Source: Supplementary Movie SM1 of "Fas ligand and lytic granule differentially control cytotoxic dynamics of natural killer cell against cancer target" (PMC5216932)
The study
The authors film human NK cells together with adherent human cancer cells and follow single target cells over time, to study how NK cells interact with their targets and how different cytotoxic pathways contribute.

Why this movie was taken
It belongs to the basic description of the co-culture. Phase contrast, one field, no fluorescent marker. The large, adherent cells are U-2 OS (human bone cancer line), the targets; the small cells in suspension are NK cells, added at time 0. The paper cites the movie for both primary blood NK cells and the NK92-MI line; which is shown here, the NK-to-target ratio and any IL-2 pre-culture are not stated. 20X objective. The printed clock, probably hours:minutes, runs from 00:00 to about 20:26. The frame interval (2, 4 or 10 min in the study) and scale are not given for this file.

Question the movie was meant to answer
How do the NK cells and target cells look, move and make contact over time, and what, if anything, happens to each target cell?

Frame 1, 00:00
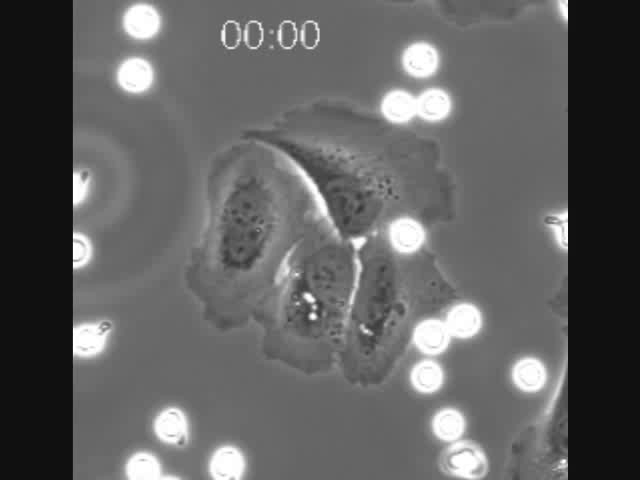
U-2 OS osteosarcoma cells and human NK cells have just been put together, and the targets still look healthy. Four of them form a central island, spread flat on the substrate with thin, irregular lamellae, intact nuclei with dark nucleoli, and bright ridges where neighbours abut. Two carry refractile granules beside the nucleus, probably vesicles or ingested debris; with no blebbing or shrinkage, these are not evidence of death.

The NK cells are small, non-adherent lymphocytes, so most appear as round, phase-bright spheres. A few at the periphery have a small protrusion, suggesting that they are already polarising to crawl. Several lie over or against the island's margin, but phase contrast cannot tell resting there from a functional synapse.

From other work, NK cells adhere through integrins such as LFA-1 and weigh activating against inhibitory signals, including those from MHC class I. If activation wins, they polarise lytic granules and release perforin and granzymes, or engage death receptors through Fas ligand or TRAIL. Granule killing can be fast; death-receptor killing is often slower. The experiment asks how contacts form, how long they last, and whether each target survives, rounds up, blebs or lyses. Without a marker, morphology and timing can only hint at the pathway.

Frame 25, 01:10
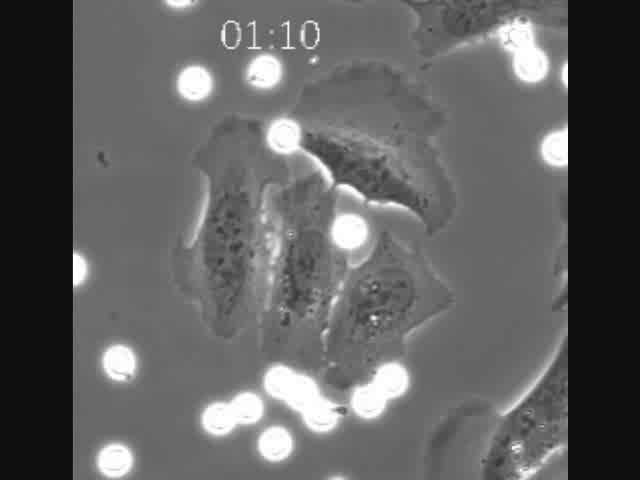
Over this first hour, a few NK cells hold lasting contacts while others meet targets only briefly, and no target has been killed. The NK cell at the island's right-hand junction is already touching the targets at 00:00. It slides inward along their border, reaches the point where three of them meet by about 00:35 and is still near there, so it has stayed with the island for the full 70 min. A second settles at the notch between the left and upper targets from about 00:35. Contacts this long allow adhesion and signalling, but their persistence could also reflect inhibited engagement or simple lodging in a crevice. Others relocate between time points, while several gather along the lower margin, perhaps through adhesion to one another as well as to targets.

The U-2 OS cells stay spread and motile. The upper one extends its lamella outward while its body elongates along the opposite edge, the middle one lengthens between its neighbours, and the left one pulls in part of its outer margin. With nuclei intact and no blebbing, this looks like ordinary actin-driven remodelling; any sublethal NK effect cannot be judged.

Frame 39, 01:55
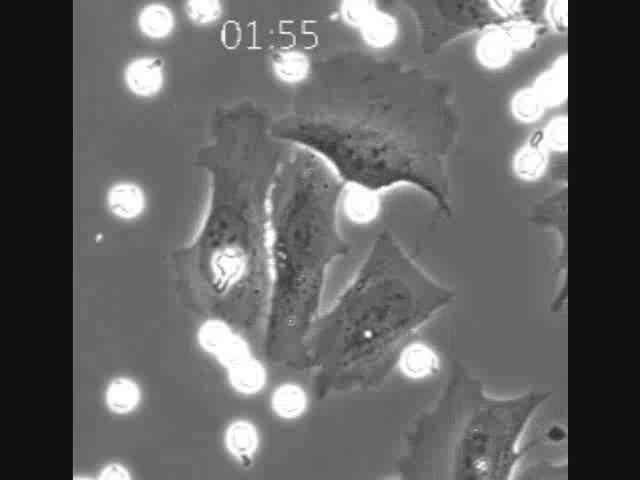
The central NK cell has now stayed with these targets for nearly two hours, yet none has died. As the middle and lower-right U-2 OS cells draw apart and the upper one pulls back, they open a wedge; this NK cell sits in it against the middle target, then lies at the concave edge of the upper target by 01:55. Staying attached as the junction changes shape favours adhesion over simple lodging in a crevice, but does not show lytic signalling. The NK cell in the upper-left notch is still there at 01:25 and gone by 01:30, after about 50 min; its targets survive, so a contact of this length need not kill within this period.

By 01:55 another NK cell lies over the left target's body, irregular and less spherical. It is probably polarised, either scanning or starting a synapse. Others form changing chains below the island and crowd around the target at upper right.

The targets' nuclei remain intact and their lamellae active, without blebbing. Their separation probably reflects ordinary contractility and migration, though an NK contribution cannot be excluded.

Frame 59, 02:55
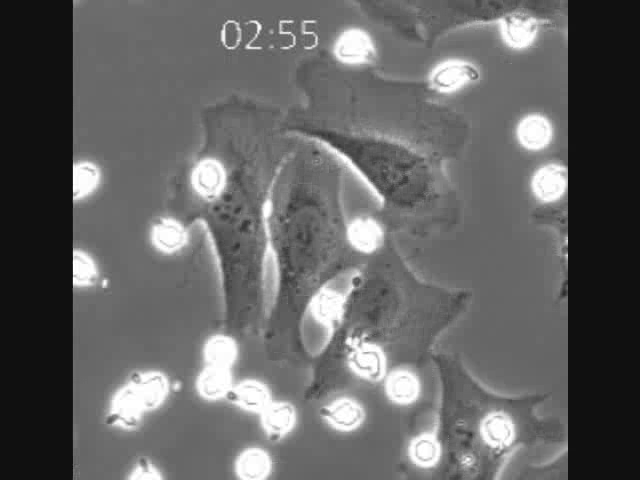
The NK cells are still sampling targets rather than killing them. The central NK cell stays against the upper U-2 OS cell until about 02:45, flattening along its edge, then sits lower, between the middle and lower-right targets, by 02:50. It has been with the island for nearly three hours while the upper target extends new lamella, so prolonged attachment alone has not been lethal so far.

The NK cell over the left target is off its body by 02:05. A phase-dark, bright-rimmed body then appears inside this target's outer margin at 02:25, advances to the nucleus by 02:35, rounds into a disc there at 02:40 and is gone by 02:45. Such a crossing within 20 min points to an NK cell flattened tightly against the target, probably squeezed beneath it, rather than a fold or vacuole. T cells flatten in a similar way when they crawl under endothelium (PMC5810271). The target's margin retracts into a concave edge, but the cell body stays intact.

The island loosens as gaps open between neighbours, probably through target contractility, though NK involvement is possible. An NK cell enters the gap beside the lower-right target by 02:45 and elongates within it, while an irregular one lies over that target, perhaps starting a synapse.

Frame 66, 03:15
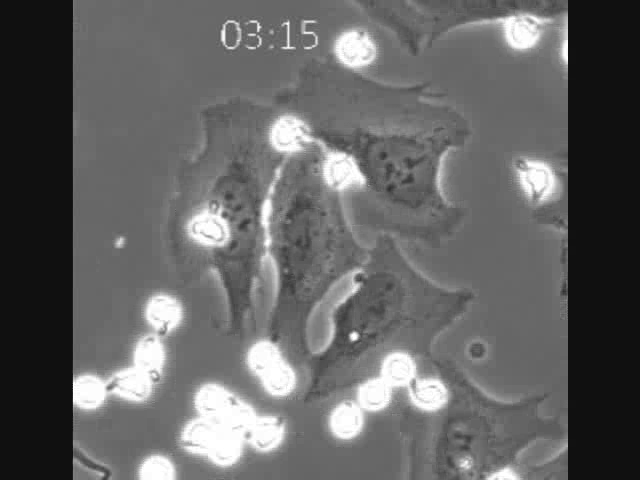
The NK cells are using the borders between targets as crawling routes, and still no target dies. The NK cell in the gap beside the lower-right target moves up to meet the central one by 03:00. The pair travels together to the upper target's concave edge by 03:10. By 03:15 one presses against that edge, and the other, if identities hold across these 5 min steps, has reached the junction with the left and middle targets. Such travel probably reflects integrin-based adhesion with continued scanning, rather than stable, lytic synapses.

The irregular NK cell over the lower-right target leaves by 03:00. The refractile granule seen there was in this target before the visit, so it is probably the target's own vesicle rather than material left by the NK cell. The target remains spread and intact, so that contact was brief and not rapidly lethal.

An NK cell shifts across the left target toward its nucleus and becomes irregular. Meanwhile this target's lamella re-advances into its concave margin, so the earlier retraction was reversible remodelling rather than the start of collapse. The upper target also extends lamella into the wedge, with its nucleoli clearly visible.

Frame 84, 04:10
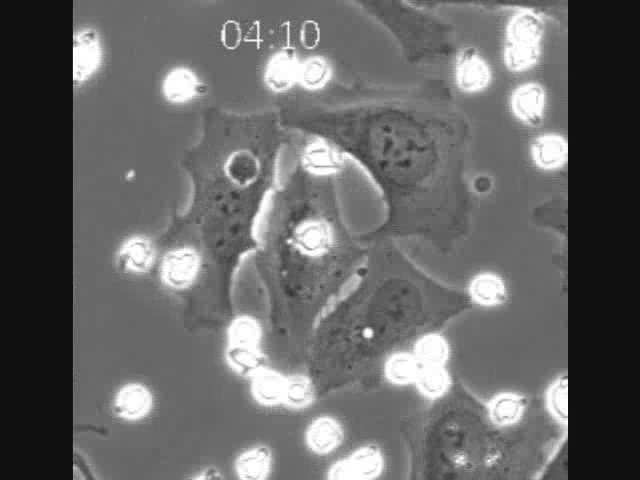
The NK cells break off their junction contacts and redistribute, and still no U-2 OS cell dies. One of the paired cells leaves the upper target's concave edge by 03:25, and the junction is empty by 03:35. The NK cell near the left target's nucleus moves back to its margin, so neither contact had matured into rapid killing. The cluster below the island gathers, then largely disperses. By 04:10 one NK cell is in the upper wedge and an irregular one lies over the middle target's body.

A phase-dark body enters the left target at its outer margin by 03:50, passes over or under the nuclear region at 03:55-04:00, turns irregular and two-part at 04:05, and by 04:10 is a rounded, bright-rimmed disc beyond the nucleus. Its entry from the edge and its movement suggest an NK cell, probably flattened beneath the target; a large vacuole is less likely, and phase contrast cannot exclude internalisation. The target remains spread.

The upper target fills in its concave outer edge with new lamella while its opposite side withdraws, widening the wedge. Its intact nucleus and nucleoli suggest actin-driven migration, not injury.

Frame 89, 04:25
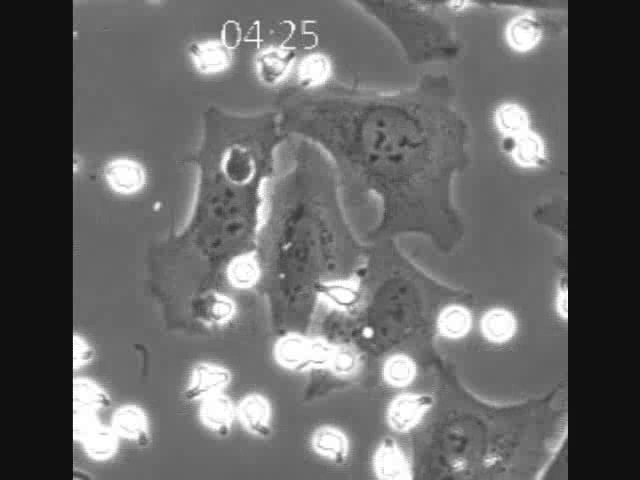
The NK cells keep making short contacts, and the targets respond with nothing more than remodelling. The NK cell over the middle target has left by 04:15, exposing an intact nucleus, and the upper wedge is also clear of NK cells by 04:20. Activity moves to the lower gap between the left and middle targets, where several NK cells gather. One spreads irregularly toward the middle target at 04:20. Another has a phase-dark, flattened part against the left target's lower lamella at 04:15 and 04:25, probably a polarised cell adhering closely, though this does not show a lytic synapse. By 04:25 an elongated NK cell lies in the slit beside the lower-right target.

The middle target pushes lamella into the upper wedge, reducing it to a small pocket, while the left target spreads outward at its lower margin. Such protrusion implies working actin machinery. The rimmed disc beside the left nucleus, probably a flattened NK cell, persists and becomes slightly oval; its host shows no blebbing or rounding.

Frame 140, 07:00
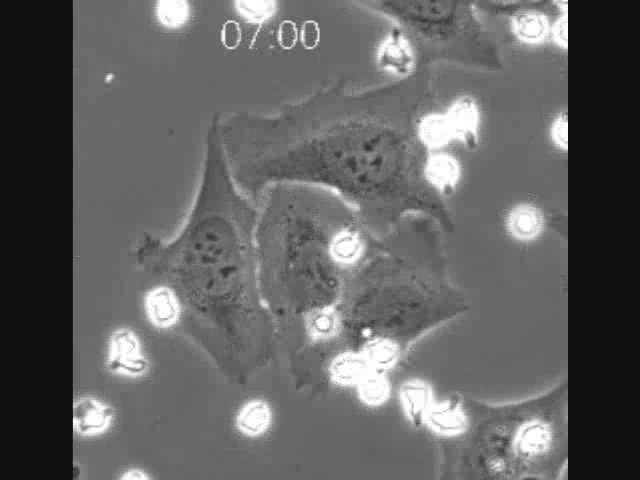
The NK cells keep probing and crossing targets, and all four central U-2 OS cells are still alive at 07:00. One NK cell settles at the lower end of the slit between the middle and lower-right targets by 04:35 and can be followed there at every 5 min step, about 2.5 h so far. The targets close around it: the slit shrinks to a thin line by about 05:45-06:30 and is largely sealed by 07:00. A round NK cell stays at the left-middle border from about 04:25 to 05:55, then leaves without harm to either target.

Phase-dark, rimmed bodies cross the targets repeatedly. The disc in the left target is gone by 04:40, while another dark body roams that target's lower lamella and leaves at its edge by 05:00. One lies inside the lower-right target's lower margin at 05:00, rests as a disc at its nucleus from 05:30 to 05:55 and slips out by 06:05, exposing an intact nucleus. Others cross the left target at 06:25-06:35. Entry and exit at margins favour NK cells flattened against, or beneath, targets over vacuoles, though internalisation is not excluded. Even an hour of such contact is tolerated.

The left target narrows into a spindle, while the upper one spreads toward it and the lower-right one extends lamella upward: probably migration rather than apoptotic shrinkage. By 07:00 three NK cells cluster at the lower-right target's lower margin.

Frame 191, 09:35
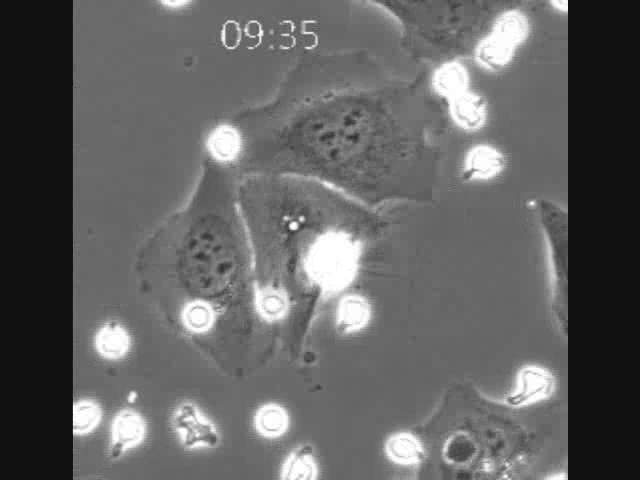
The lower-right U-2 OS cell collapses between 08:55 and 09:05, the first probable kill here. At 08:55 it is spread with visible nucleoli. At 09:00 its free edge has pulled in to a dark, ruffled arc, by 09:05 it is a phase-bright, blebbing mass with retraction fibres on bare substrate, and by 09:35 it is compact. The uneven surface suggests apoptotic blebbing, with actomyosin contracting as adhesions fail; mitotic rounding is not excluded, but usually gives a smoother sphere.

The NK cell lodged at this target's border with the middle cell is there at every step until 09:00, about 4.5 h after it settled, and an NK cell, probably the same one, is at the left-middle border by 09:15. A phase-dark NK cell also crosses the middle target from 08:55, and two touch the islands' lower edge at 09:00. The long-staying cell may have killed by granule release or death receptors, but the middle target shared its contact and stays spread, so contact time alone does not decide fate.

The middle target gains refractile vesicles. The upper and left targets keep intact nuclei and extend lamellae; the upper-middle gap widens at 07:55, then closes. A pale ghost with refractile fragments drifts past the left target at 07:50, probably a cell that died elsewhere. A rimmed disc appears in the peripheral target below.

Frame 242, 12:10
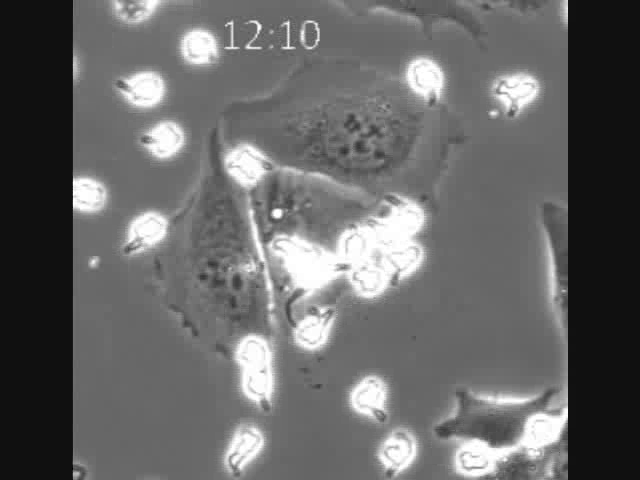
The collapsed U-2 OS cell stays anchored, and NK cells gather on it only after the damage is evident. From 09:35 to 11:20 the mass draws into a bright triangle with dark, branching processes. These could be stretched adhesions of a dying cell or partial re-spreading, so death is still unproven; the absence of daughters about three hours on argues against mitosis. By 11:40-12:10 several NK cells crowd its outer side, perhaps held by exposed ligands or by one another, too late to explain the first collapse.

The middle target withdraws its lower tail by 10:55 and its nucleus is no longer clear, so it may be failing too, or even form part of the mass. The left and upper targets remain spread with distinct nucleoli, although an NK cell lingers on the left target's border and tip until about 11:20.

The peripheral target below loses its rimmed disc by 09:45. It rounds at 11:10 and stands as a smooth sphere with a dark central bar, probably its condensed chromosomes, from 11:15 to 11:45. By 12:00 a flattening angular cell lies beside a second body, and by 12:05 both are spreading. This is probably a completed mitosis of about 45 min, carried through with NK cells pressed against it; the furrow itself is hidden.

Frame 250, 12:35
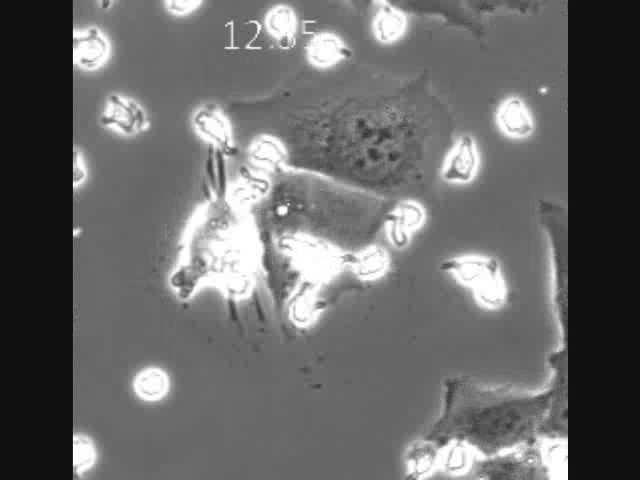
The left U-2 OS cell pulls in and rounds abruptly, more likely to enter mitosis than to die. It is still spread at 12:25. By 12:30 its upper process has thinned to a thread and its margin is drawing in, although its nucleoli remain distinct. By 12:35 it is a phase-bright, lumpy mass held by long, straight retraction fibres above and below. In other cells, focal adhesions are dismantled at mitotic entry, which allows rounding on retraction fibres (PMC9106588), and nucleoli can stay visible until late prophase, so this sequence fits. The lumpy surface would also fit early apoptotic blebbing; the test is whether the cell smooths into a sphere and divides.

NK cells sit at or near this target's lower tip from 12:10 to 12:25, and two lie over its lower body at 12:30. Their timing would suit rapid killing, but NK cells visit all targets so often that coincidence is no evidence of cause.

The NK crowd beside the first collapsed mass thins to a few cells, so that gathering was transient. The upper target stays spread with intact nucleoli; the middle target's lamella also persists, though its nucleus remains unclear.

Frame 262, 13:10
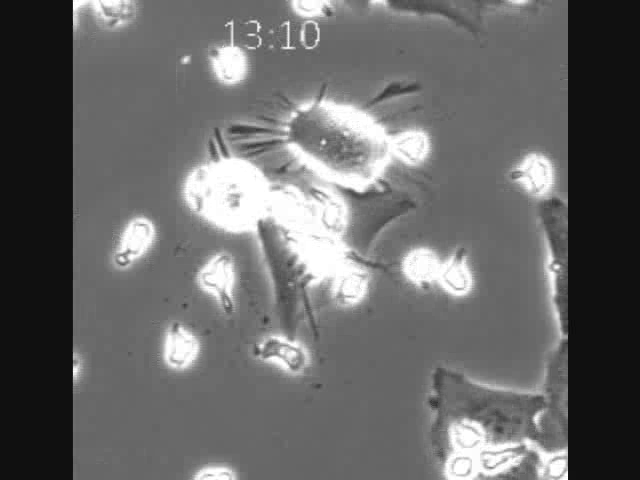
The upper U-2 OS cell begins to round between 12:55 and 13:00, while the left one looks increasingly mitotic. The left target is a compact, smooth sphere by 12:40, and a dark bar or patch lies at its centre from 12:45 to 13:10, as expected of condensed chromosomes near a metaphase plate. No blebs or fragments form, which argues against apoptosis.

The upper target is still broadly spread at 12:50, with distinct nucleoli. By 13:00 it has contracted into a bright-edged, angular body, and by 13:10 it is a smaller oval with many straight retraction fibres marking its former footprint. Its centre is granular and its nucleoli are no longer distinct, so it is probably passing from prophase toward metaphase; death is not excluded yet, but no lysis or blebbing is evident. An NK cell is on its left margin at 12:50-13:00, and another holds its opposite end from 13:00 to 13:10, but contact at this moment does not show that either caused the rounding.

The middle target behaves differently: its outer margin draws into concave arcs between its remaining attachments, and NK cells cover its body by 13:10. It is retracting, but not yet clearly dying.

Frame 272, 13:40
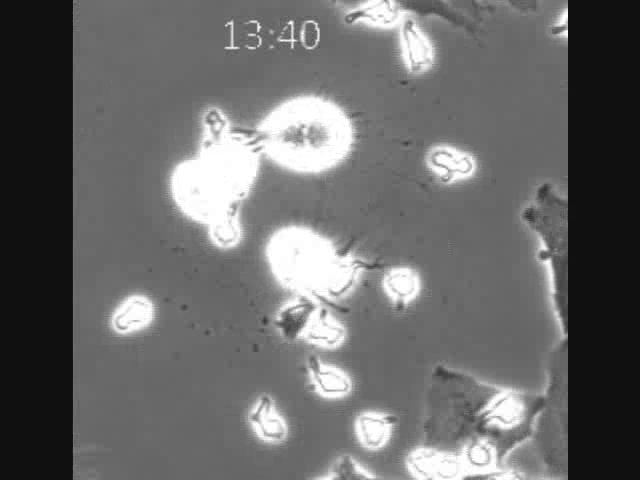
The middle U-2 OS cell now collapses, so no spread target remains in the central island. At 13:20 its lamella is still stretched between corner attachments around a phase-bright, spiky centre. It narrows sharply by 13:25, and by 13:30 only a compact mass with a few retraction fibres remains. Contractile tension probably pulled the weakening adhesions loose. The mass may include the first collapsed target, since the two cannot be separated.

NK cells lie over this target's body at 13:10 and one touches its lower tip until 13:20, fitting either killing route. The cluster on the mass at 13:35 arrives after collapse and largely disperses by 13:40.

The other two rounded targets look mitotic. The left sphere still has a dark central plate at 13:30, begins to change shape by 13:35 and is two-lobed at 13:40, probably anaphase or cytokinesis, though NK cells overlap it. The upper target sheds attachments and becomes a smooth sphere with a dark central band, as expected at metaphase. NK cells touch both without visible injury.

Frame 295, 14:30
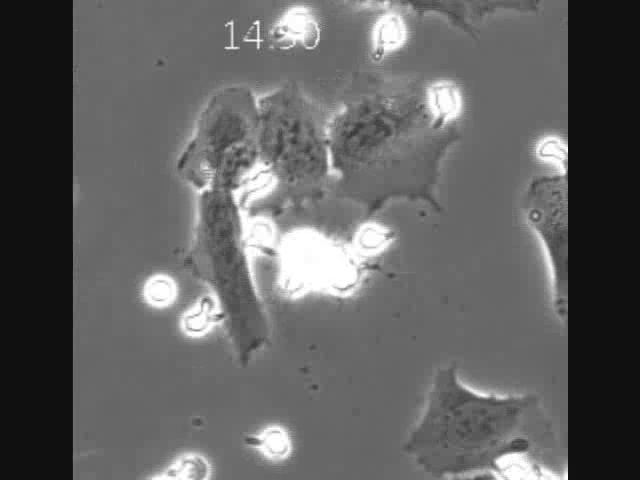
The left and upper U-2 OS cells complete mitosis. In the upper one, dark bands lie across an elongating body at 13:45, probably separating chromosomes, a furrow cuts in at 13:50 and two bodies joined by a narrow waist occupy its place by 13:55, while the left sphere has become an elongated, paired form. By 14:10-14:15 four cells are re-spreading, with the lowest extending a thin process. By 14:50 they are flat, with broad lamellae and dark nuclear detail again. Rounding lasted about 80 min in the left target and 50 min in the upper one, plausible mitotic durations. Daughters are probably rebuilding integrin adhesions and reforming nuclei as actin drives spreading.

NK cells touch several daughters without visible injury, as they touched the rounded mothers, so contact alone is a poor sign of killing.

The middle mass behaves differently: it neither divides nor re-spreads, and the dark fragment beside it disappears by 14:00. It remains the only probable death site in the island, but how many targets it contains is unresolved.

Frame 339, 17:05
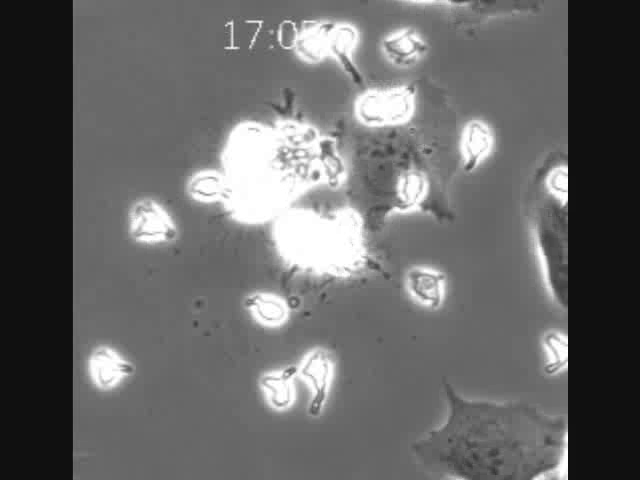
The NK cells are now probably killing the newly divided U-2 OS daughters, with three neighbours failing in succession. Several NK cells gather along the lower, spindle-shaped daughter from 15:00, pack its flank at 15:35 and lie over it at 16:00. It is still spread then, darkens and shrinks at 16:05-16:10, and by 16:20 is a phase-bright sphere. The upper-left daughter gains a refractile granule, narrows and darkens from about 16:00, and has joined the bright mass by 16:35. The middle daughter draws in from 16:45, and by 17:05 it is a cluster of bubble-like blebs with stubby retraction fibres.

These cells divided only two to three hours ago, so another mitosis is very unlikely; contraction and blebbing fit apoptosis. Several NK cells delivering cumulative granule hits, or death-receptor signals, could explain the roughly one-hour lag; killer T cells can kill solid-tumour targets by such additive damage (PMC8410835). Spread from neighbour to neighbour suggests serial or shared attack, but no single killer can be followed.

The right-hand daughter stays flat with visible nucleoli, although NK cells now lie on it and its margin is retracting. The older mass stays anchored and refractile, without visible lysis.

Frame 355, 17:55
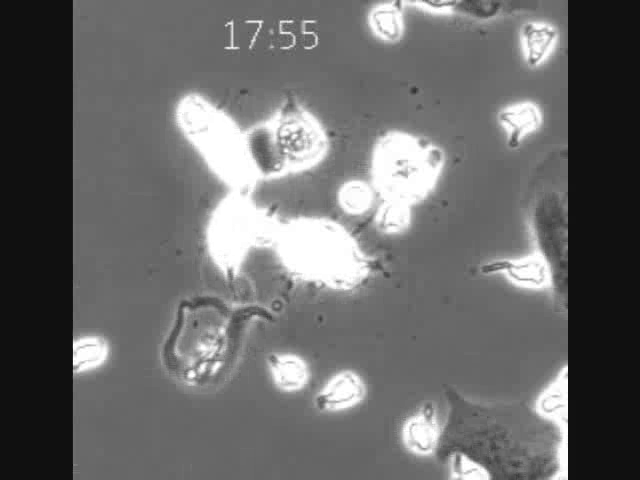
The right-hand U-2 OS daughter now collapses, so all four daughters have rounded or contracted. NK cells cluster over it at 17:15 and keep visiting, yet its dark nucleoli and flat body persist at 17:40. By 17:45 its margin is fringed with spiky retraction fibres, and by 17:55 it is a phase-bright, lumpy mass touched by an NK cell. Contractility probably tore it loose within about 10 min, after at least 40 min of NK contacts. Cumulative granule hits or a delayed death-receptor signal both fit.

The middle daughter's blebs give way to a rounder body by 17:30. It then becomes angular, with a vesicle-filled centre and a growing phase-dark lobe by 17:55, possibly swelling or failing membrane, though partial re-spreading is not excluded. The other two draw out into elongated, linked bodies, still without clear lysis.

A phase-pale body with refractile fragments, probably a dead cell's ghost, drifts in from outside by 17:20; its killer is unknown. The peripheral target below stays spread despite NK contact.

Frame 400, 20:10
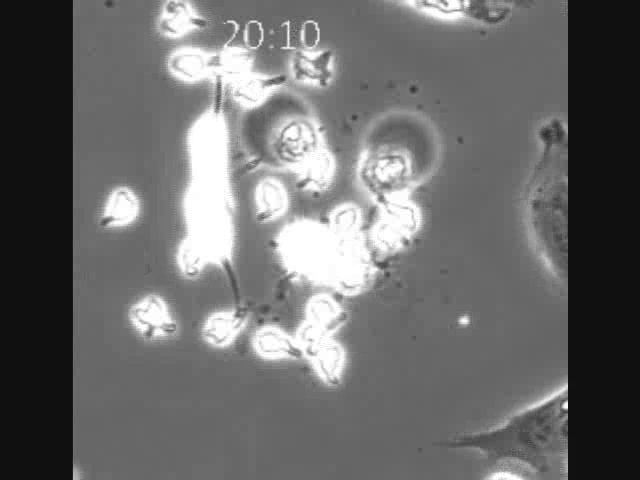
The NK cells' contracted targets now die outright: two of the four U-2 OS daughters swell and probably lose membrane integrity. The middle daughter's phase-dark lobe balloons into a thin-rimmed sphere by about 18:10, so it was swelling, not re-spreading. The right-hand daughter is still bright then; a small dark blister bulges from it at 18:25 as it loses refractility, and this has become a similar balloon by 18:50. In both, a granular remnant, probably condensed nucleus and organelles, sits at one side of a nearly empty envelope. Water entry and leakage of cytoplasm would explain this.

The right-hand daughter's blister starts about 35 min after its collapse and is large within an hour, which fits apoptosis proceeding to secondary necrosis. Perforin damage could contribute. NK granzymes can also drive primary necrosis with large blebs, but other work found this prominent in MCF7 cells and not in U-2 OS (PMC8323222).

The other two daughters separate from the older mass and line up as a refractile column held by retraction fibres; neither they nor the mass shows ballooning. NK cells remain motile and polarised, gathering on dying targets and fibre tips. The lower-right peripheral target has drawn back into a tapered shape but stays spread.

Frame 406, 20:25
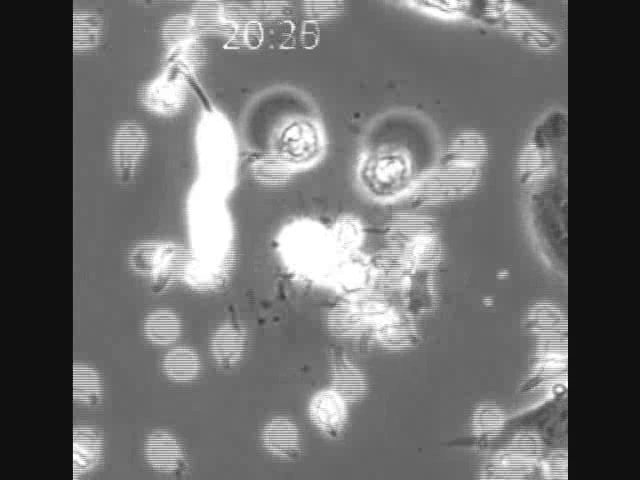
The NK cells keep working on targets that have already collapsed. The column of two contracted U-2 OS daughters loses its lower anchor: its retraction fibre still reaches the substrate at 20:15, but by 20:20 only stranded fragments remain and the column bends. Its upper fibre swings sideways with NK cells at the tip, so they are probably tugging on it, although recoil after release could contribute.

The two ballooned daughters keep their size and granular remnants as NK cells come and go, so swelling has reached a plateau, as expected once ions and water equilibrate across a leaky membrane. The column and older mass stay refractile, so their membranes have not visibly failed.

More NK cells enter the field, most with a trailing uropod-like tail, and several reach the tapered lower-right target by 20:25. It stays spread, as does its right-hand neighbour. Target fate thus remains uneven despite shared exposure, and morphology alone leaves granule killing and death-receptor signalling unresolved.

